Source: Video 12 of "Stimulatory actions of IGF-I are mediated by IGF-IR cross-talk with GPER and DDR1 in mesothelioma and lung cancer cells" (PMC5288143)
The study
The authors treat cultured human mesothelioma (IST-MES1) and lung cancer (A549) cells with the growth factor IGF-I or with collagen I, and test whether the receptors IGF-IR, GPER and DDR1 play a part in gene expression and cell movement.

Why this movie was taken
It belongs to the knockdown set (Videos 7-12), in IST-MES1 cells. Cells were transfected for 24 h with control shRNA or shRNA against IGF-IR or GPER, then treated and filmed. As the last file it is most likely GPER knockdown with IGF-I, but neither the shRNA nor the treatment is labelled, so this is unsure. Single panel, greyscale transmitted-light view, no fluorescent marker described. Methods give one image every 10 min for 8 h, at 37 °C and 5% CO2; no clock is printed. Scale bar 200 µm.

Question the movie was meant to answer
How much, and in what way, do the cells move or change shape during the recording under this condition?

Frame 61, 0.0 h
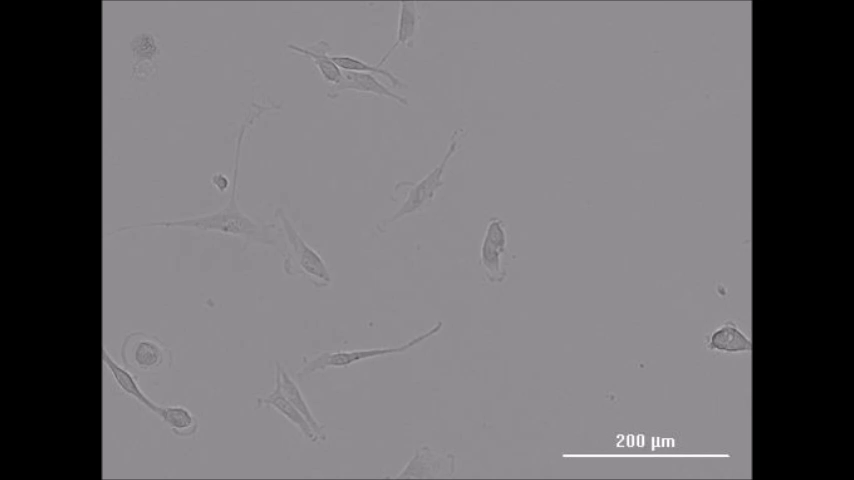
These mesothelioma cells are crawling, or poised to crawl, one by one rather than as a sheet: they lie far apart, with only a few touching, so neighbours should hinder them little. In cells of this type, actin polymerisation pushes out a thin lamella, adhesions grip the substrate, and myosin contraction pulls the body and tail along. IGF-I normally activates the tyrosine kinase IGF-IR, whose PI3K and ERK signalling can promote protrusion and adhesion turnover. In other cancer cells IGF-I also raises expression of GPER, a G-protein-coupled receptor, and needs it to drive migration (PMC4351617). The opening title names this condition as IGF-I with GPER shRNA, so these cells should show what IGF-I does when GPER is reduced. Nothing here shows which cells took up the shRNA or how far GPER fell.

At the start most cells are attached and polarised. Many are spindles, some over 150 µm long, with a thin tail and a ruffled or fan-like edge that suggests a front. One cell holds two very long processes at an angle, probably competing fronts or a tail that has not released. A round cell ringed by a thin, flat skirt is attached all round but has no front; it may be spreading or rounding up. A granular, rounded cell near one corner may be dying. Shape alone cannot show speed, so this is the baseline.

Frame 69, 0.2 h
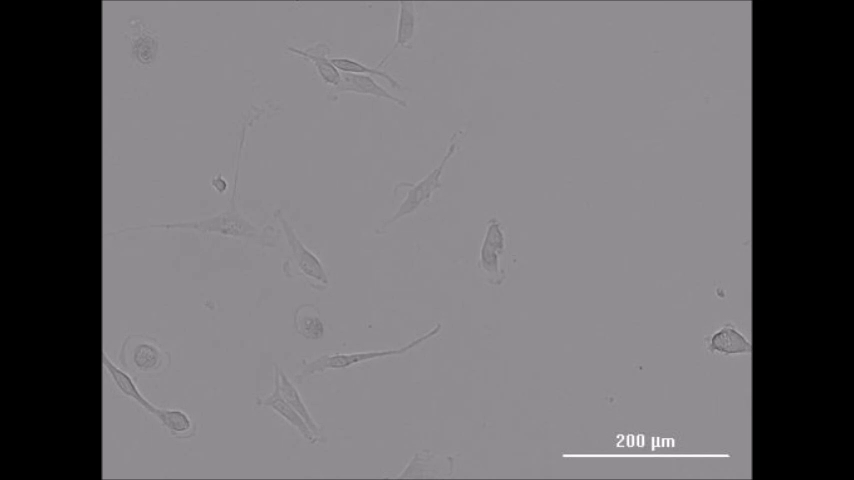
The attached cells hardly travel in these ten minutes, while loose, rounded cells account for the largest change. A round cell now sits on what was bare substrate between the spindles, too far from any neighbour to have crawled there or come from a division. It most likely drifted in and settled from the medium. Its granular body lies off-centre inside a thin, clear envelope, which suggests a large bleb, where membrane has lifted from the actin cortex, as in damaged or dying cells. The granular cell in the corner has swapped the positions of its body and clear bulge, so it is probably rolling on a weak attachment.

The earlier "skirt" around the other round cell could therefore also be a ballooned membrane rather than a flat lamella.

The spindles keep their outlines and tails. A small curled ruffle beside the two-process cell hints at local actin activity. Its upper process looks thinner, but a focus change could explain that.

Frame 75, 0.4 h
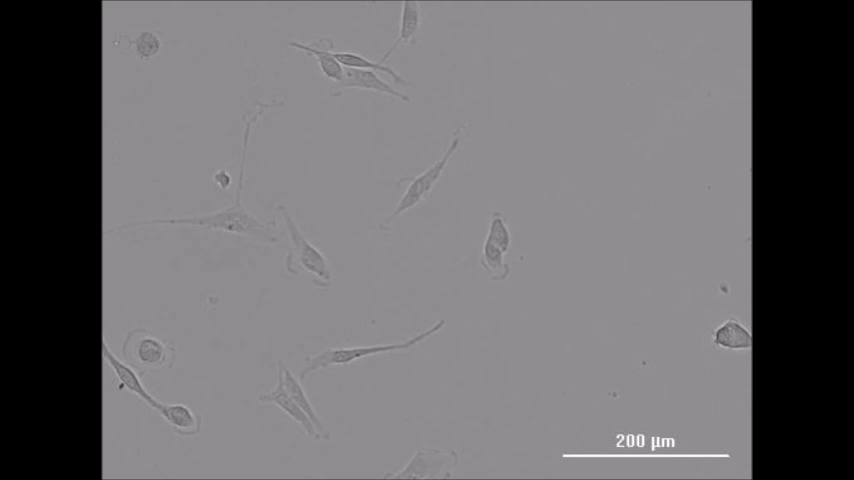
The attached cells still make almost no net progress. They and the debris on the substrate shift together by a few micrometres, which is stage drift rather than crawling. Fronts and tails keep their places relative to each other, so any protrusion is not yet being turned into travel.

The bleb-bearing round cell that appeared at 0.2 h has gone, leaving bare substrate. I said it had settled, but it evidently never gripped and was probably carried off in the medium. The round cell with the skirt stays put and keeps the skirt, which favours real attachment, though a ballooned membrane is still possible. The granular corner cell has swung its clear material to another side, consistent with rolling on a loose hold.

Active remodelling is clearest in the short isolated cell at mid-field: its side notch has changed and its lower end is now a broader fan, probably actin-driven. The two-process cell's upper process is distinct again, so its earlier thinning was probably focus.

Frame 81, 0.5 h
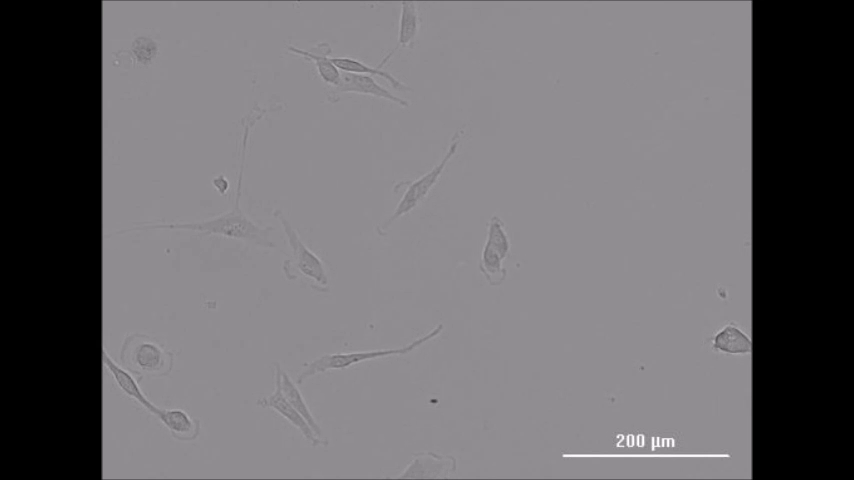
The attached cells are mostly holding their ground, changing shape at the margins without travelling. Cells and substrate debris shift together by roughly 7 µm, so this is stage drift again; once it is discounted, spindle fronts and tails stay in place. Adhesions at both ends are probably balancing contraction, so no tail is being released. The isolated spindle does reorganise internally: since the start its nuclear region has slid roughly 8 µm along the cell, away from the thin tail, while both ends stay put. Actomyosin tension on the nucleus could do this without any step of the whole cell.

The short mid-field cell keeps remodelling: the broad fan at its lower end now looks narrower and more pointed. This suggests a protrusion that extended and partly withdrew rather than a stable front. The curled ruffle on the cell beside the two-process cell persists without advancing.

The skirted round cell is nearly unchanged and moves only with the substrate, which supports attachment but shows neither spreading nor rounding up. The granular corner cell also moves with the drift this time, with a clear bulge to one side, so it has some hold and my rolling interpretation gains no support here. Half an hour is too short to judge an effect of the knockdown.

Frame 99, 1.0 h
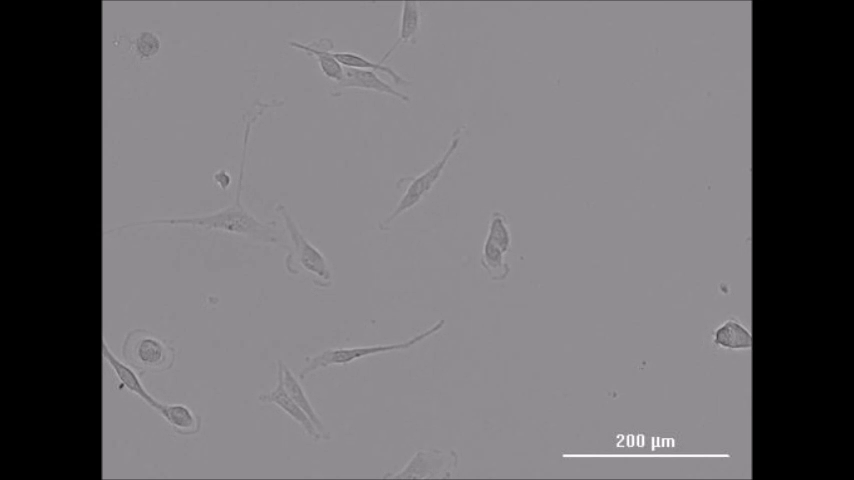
This picture adds no new behaviour, because it is the 0.4 h image shown again: even a loose particle beside the joined spindles lies exactly where it did. The broad lower fan of the mid-field cell is therefore not a fresh extension, and the apparent backward steps elsewhere are not cell movements.

The one new image since 0.5 h, at about 0.8 h, shows slow remodelling only. The mid-field cell keeps its lower fan, still narrow and drawn to one side. The spindle beside the two-process cell keeps its curled side ruffle and the curved rim at its lower end without advancing on either. The two-process cell retains both long arms, so neither end is winning, and the skirted round cell is unchanged, arguing against rapid spreading or rounding.

On the granular corner cell, the clear bulge swings from one side to above the body by 0.8 h. It stays attached while it turns, which suggests a blister of membrane on a loose connection and still fits damage.

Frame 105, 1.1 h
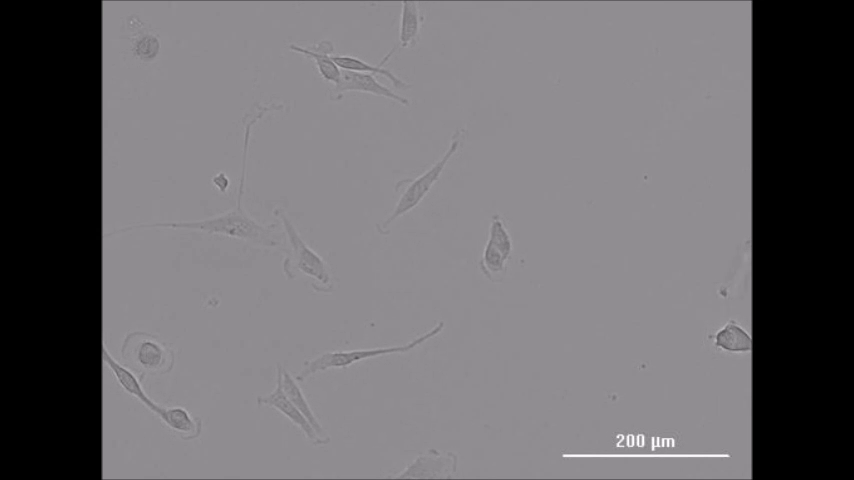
The attached cells go on remodelling slowly, and the change from the last picture looks abrupt only because that picture repeated 0.4 h. Compared with 0.8 h, the mid-field cell's lower fan is thinner and fainter and its waist-like notch slightly smoother. The fan is probably flattening or withdrawing while cortical contraction redistributes cytoplasm, and the cell has gained no net ground.

Two cells have begun to travel a little. Since the start, and with drift removed, the body of the two-process cell has crept about 6 µm toward the neighbouring spindle, and that spindle's body about 4 µm toward it. They have made no clear contact, and both long arms remain, so this is a shift of the body between anchored processes.

The far-edge cell now bears a small knob on a short stalk, probably a filopodium or a small bleb. At the edge of the field near it, a faint, thin outline reaches in beside a speck of debris. It may be the lamella of a cell outside the view, something floating past, or a focus change. The clear bulge of the granular corner cell lies above the body, as at 0.8 h.

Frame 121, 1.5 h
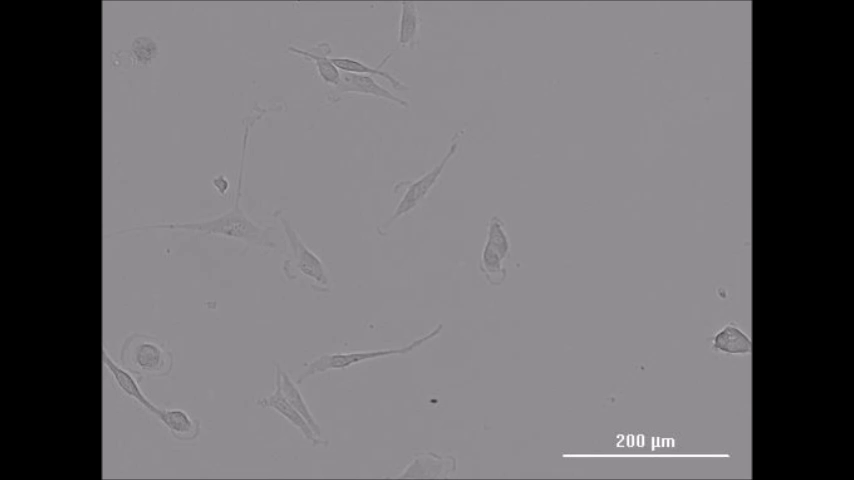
Nothing new can be said about the cells since 1.1 h, because the images in this interval repeat those of 0.5 and 0.8 h, and the present one is the 0.5 h picture again, with the same dark particle on the same patch of substrate.

The mid-field cell's lower fan therefore has not re-extended, nor has its waist pinched in again; this is its earlier shape. The faint outline at the far edge seems to vanish and the clear bulge on the granular corner cell seems to swing to its lower side for the same reason. The last real observation remains a thinning fan at 1.1 h.

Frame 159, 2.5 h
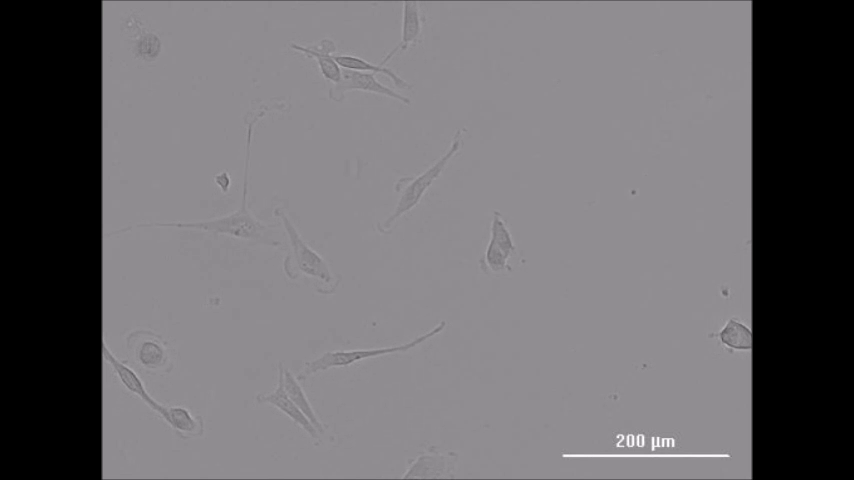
Over this hour most cells still remodel rather than travel, but two are creeping together. With drift removed, the two-process cell's body has moved about 10 µm since the start, toward the neighbouring spindle, and that spindle's body about 5 µm toward it. Most other spindle bodies keep their positions, so protrusions turn over while the main attachments hold.

The short mid-field cell steadily loses its lower fan. Already thin at 1.1 h, it fades through 1.7-2.0 h and is now a blunter end with small lateral points, while the opposite tip has become narrower and slightly longer. Actin-driven protrusion at the lower end has probably given way to contraction, and the tip change hints that polarity may be shifting, though the body has barely followed. Images near 2.2 and 2.3 h repeat 1.1 and 1.7 h and are not counted.

The spindle beside the two-process cell does the reverse: its side ruffle smooths into a rounded lobe and the rim at its lower end spreads into a broader lamella, so it is building adhesive area, perhaps ahead of a step.

The far-edge cell has drawn back about 6 µm since the start and its visible end is becoming more tapered. The two-process cell keeps both arms and the skirted cell is nearly unchanged.

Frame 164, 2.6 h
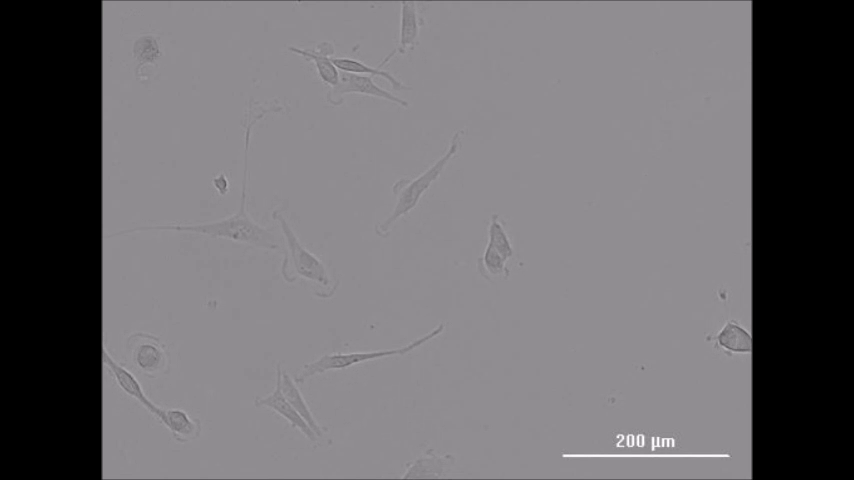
The attached cells are back to small edge adjustments over these ten minutes, and none takes a step. Once a shared drift of 4-5 µm is removed, spindle bodies and tails hold position.

The spindle beside the two-process cell keeps its side lobe and the lamella at its lower end, but neither gains ground and the body has not moved into them. The broadening reported at 2.5 h has therefore paused, so it is not yet a committed front. The short mid-field cell seems to regain a faint, thin flap on one side of its lower end, while its narrow tip stays put. That weakens my idea that its polarity was shifting and fits renewed, weak actin-driven protrusion at the old end.

The two-process cell keeps both arms. The skirted cell is unchanged, so it is still neither spreading nor rounding up. By the granular corner cell, the clear material has swung from above to below, again consistent with loosely tethered blebs or fragments.

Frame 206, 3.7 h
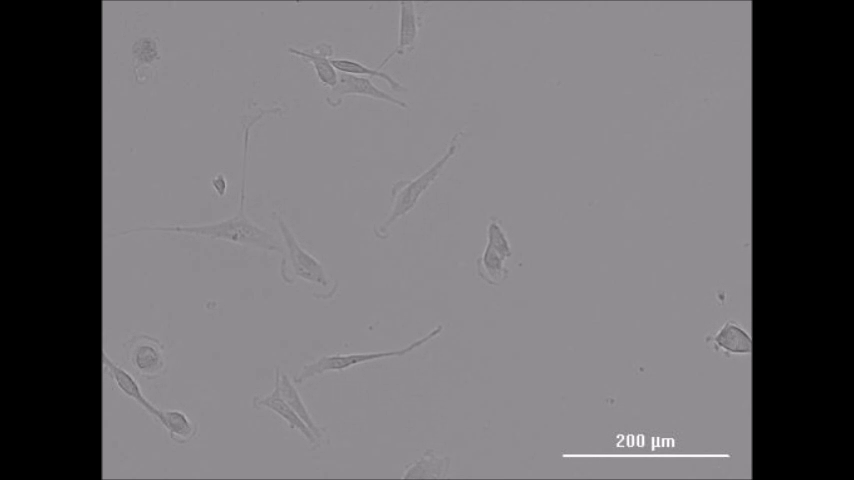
The mid-field cell re-extends its lower fan, and several other cells reshape, though the present picture is only the 2.8 h image again. In the new images of this hour, the fan is back as a smooth, rounded lamella by 2.8-2.9 h and is broader still at 3.4-3.6 h. Actin polymerisation has restarted at the end where it had died away, so that end behaves as a persistent front and my suggestion at 2.5 h that polarity was reversing looks wrong. The apparent shrinkage near 3.1 h is a repeat of 1.9 h. By 3.4 h a clear boundary also separates an upper and a lower lobe of this cell; it may be two touching cells.

The skirted round cell is pulling in its thin margin, widest on its upper side before, so that by 3.6 h only a narrow ring remains, a real retraction. The rounded lower cell of the joined spindles becomes tapered between 2.9 and 3.6 h, its body moving several micrometres toward its partner as it elongates. The cell at the lower edge draws in one side between 2.8 and 2.9 h.

The spindle beside the two-process cell enlarges both its side lobe and its lower rim. The two-process cell's body has now moved about 13 µm, slower than at first, and still holds both arms.

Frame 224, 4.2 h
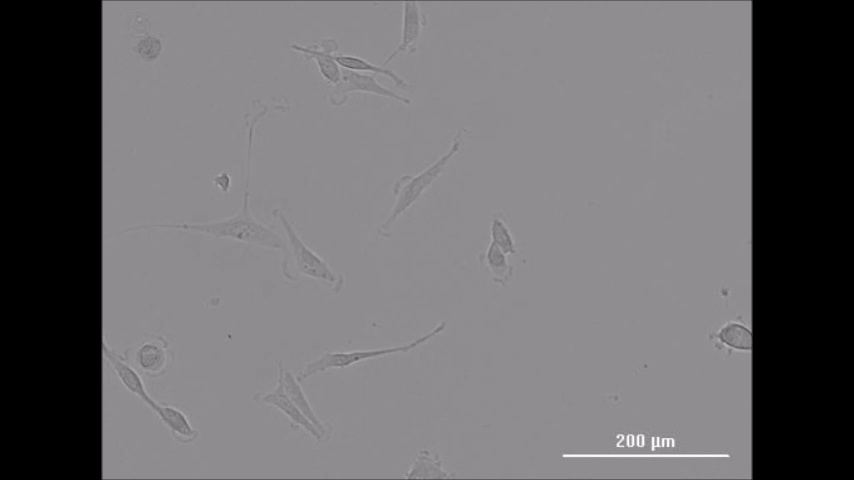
The spindle beside the two-process cell is advancing slightly at its lower end: its tapered tip has pushed about 8 µm into its own lamella since 2.9 h, while the lamella in front shrinks to a smaller, broken rim. Its upper end has not followed, so the cell is lengthening rather than stepping. The front edge of the two-process cell now meets this spindle's shaft, apparently making contact, with no visible recoil.

The mid-field cell shows its two outlined lobes, as it did at 3.4-3.6 h. It does not constrict abruptly: the single-bodied picture at 3.9 h is a repeat of 1.7 h. A slowly sharpening boundary favours two touching cells over sudden contraction, perhaps daughters, but no mitotic rounding occurs here. The lower fan, broad at 4.0 h, is drawn down to a smaller, ragged edge at 4.2 h.

The round cell's skirt remains withdrawn on its upper side, with a ruffled remnant there, while a thin rim is forming on its lower side. That redistribution suggests an actin-driven lamella rather than ballooned membrane. The lower joined spindle keeps the tapered shape it reached by 3.6 h.

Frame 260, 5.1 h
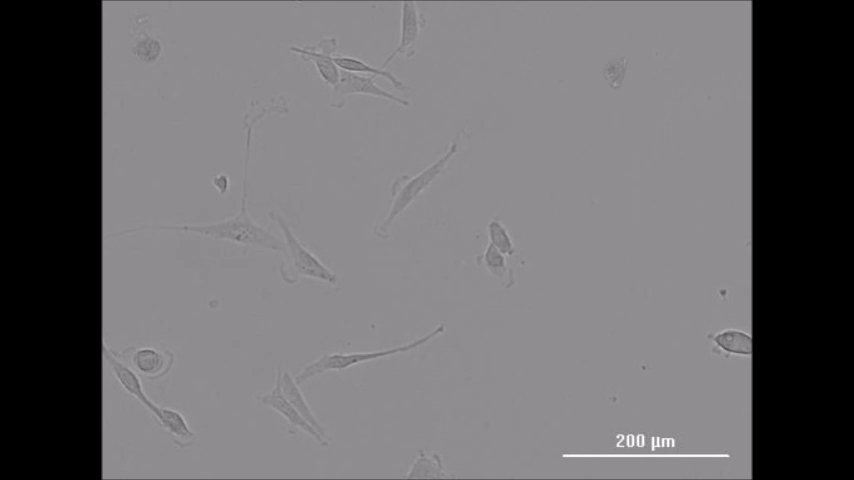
The spindle beside the two-process cell has given up its lower front: the thin rim dwindles through 4.3-4.5 h and is largely gone by 4.9 h, leaving a bare, pointed end, while the rounded side lobe persists. Actin-driven protrusion there has probably stopped. The tip keeps its ground, so the lengthening I described at 4.2 h has not become a step. The wide rims seen at 4.6 and 4.8 h belong to repeats of 3.4 and 4.2 h.

The skirted cell builds its lamella into a smooth crescent on its lower side as its body shifts a few micrometres the same way. Having earlier withdrawn the opposite margin, it is spreading asymmetrically, perhaps in early polarisation. The cell at the far edge flattens and becomes tapered, also a gain of polarity.

The two mid-field lobes stay separately outlined, making two touching cells more likely, and their lower fan shrinks to a narrow, one-sided point.

A granular, rounded body lies beside the upper cell cluster at 4.3 h and is gone by 4.5 h, and another is newly present on bare substrate at 5.1 h. Both probably drifted in from the medium without gripping, or not yet.

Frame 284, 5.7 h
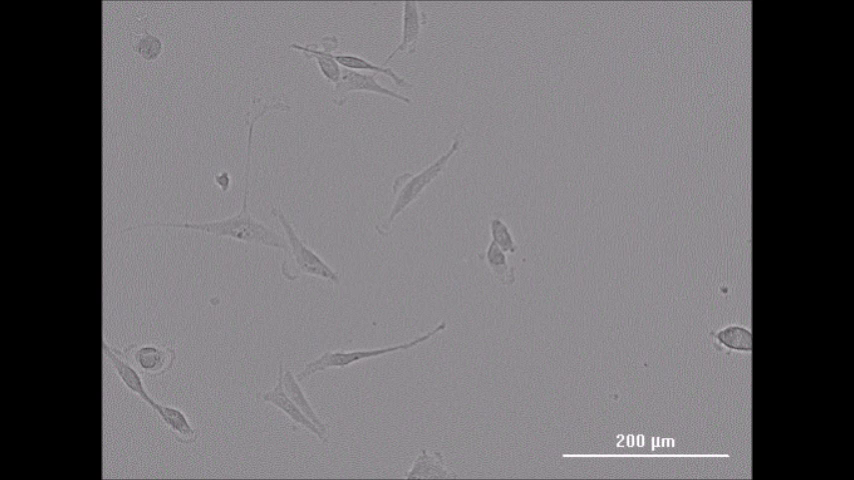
Little changes that can be trusted: the one new image since 5.1 h is that of 5.2 h, and it shows slow continuation. The pictures at 5.4-5.5 h repeat 4.0 h, and the present, noisier one matches 4.9 h in every cell.

At 5.2 h the lower cell of the mid-field pair still has a narrow, one-sided projection, so the blunt fan now on view is its earlier shape and protrusion has not restarted. The skirted cell keeps its smooth crescent on the lower side, so its asymmetric spreading stands. The spindle beside the two-process cell keeps a bare lower tip and a rounded side lobe; the broad rim at 5.4 h is old. The far-edge cell is slightly flatter and more tapered. The two-process cell keeps both arms and stays against its neighbour.

The granular body that appeared at 5.1 h is gone by 5.2 h, so it never attached firmly.

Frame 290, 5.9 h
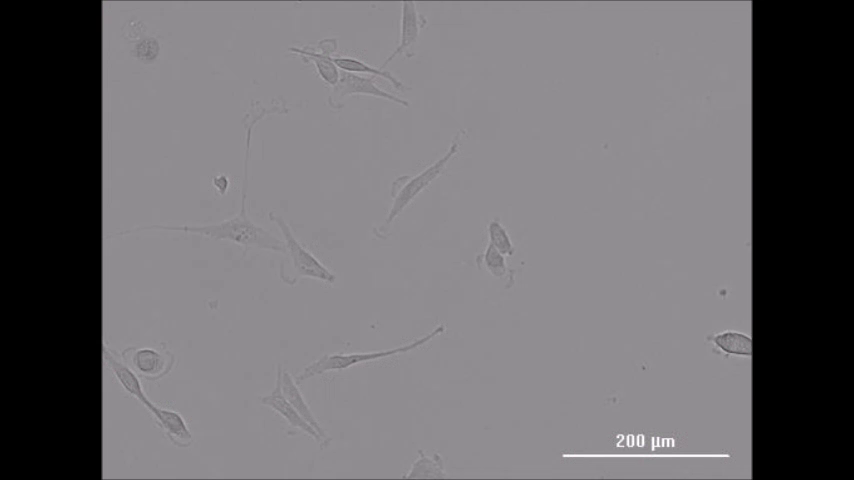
No new behaviour is shown: the present picture repeats that of 5.2 h, so nothing since then can be judged. The narrow projection of the lower mid-field cell is the one already seen, and it has not followed a new fan that formed and collapsed. In the same way the skirted cell has not rounded or smoothed its lamella again; it simply shows the lower crescent it had built by 5.1-5.2 h. The bare tip of the spindle beside the two-process cell has not drawn back, and the clear bulge on the granular corner cell has not reappeared, since both look as they did at 5.2 h.

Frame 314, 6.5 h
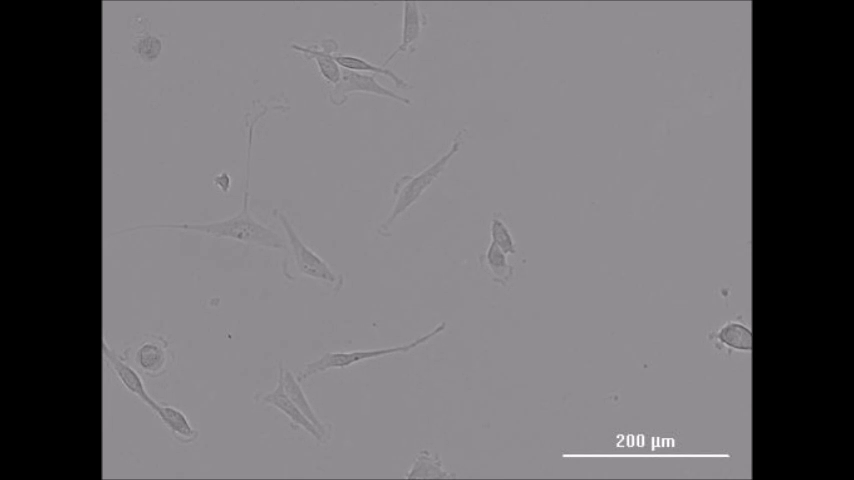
The far-edge cell becomes a smooth, elongated oval, and it does not round up: in the new images at 6.0 and 6.2 h its body is flatter and has moved about 4 µm farther from the nearby debris since 5.2 h, with fewer surface knobs. Its gain of polarity therefore continues. The rounder shape now on view, close to the debris, is the 4.2 h picture again, and the image at 6.3 h repeats 3.6 h, so neither a contraction nor early mitosis is shown.

The spindle beside the two-process cell keeps a bare lower tip at 6.0-6.2 h, and the tip has begun to draw back, by about 6 µm since 5.2 h. Its side lobe widens at the same time, so protrusion seems to be moving from the tip to the flank; the rim now visible at the tip is the old one. The lower mid-field cell has only a thin, faint fan. The skirted cell keeps its crescent as its body becomes slightly flattened. Other spindles and both long processes hold position.

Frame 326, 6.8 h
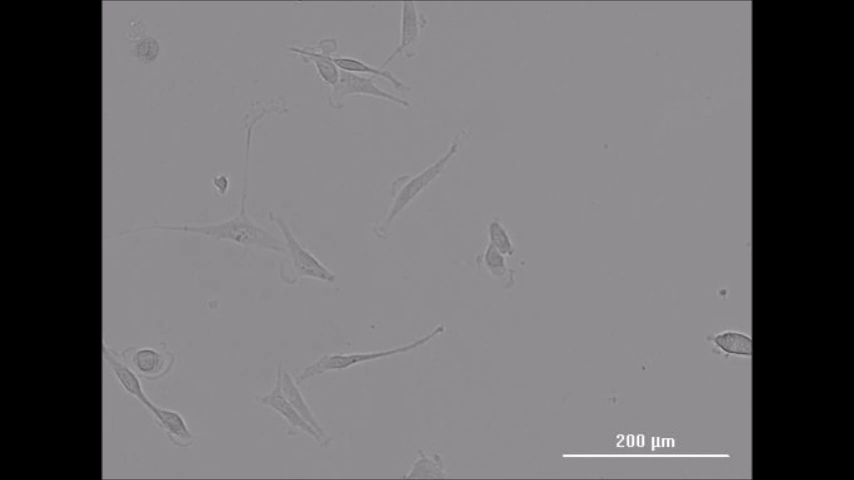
Again no new behaviour can be read: the image at 6.6 h repeats 4.9 h and the present one repeats 5.2 h. The far-edge cell has therefore not reversed a rounding or slid back and forth; it passes from one earlier shape to a slightly later one. The loss of the lower rim on the spindle beside the two-process cell is likewise the change already seen by 4.9 h, and the mid-field fan's narrowing and the skirted cell's smooth lamella belong to that time too. The latest real observations remain those of 6.2 h, with an oval far-edge cell and a spindle drawing back its tip while widening its side lobe.

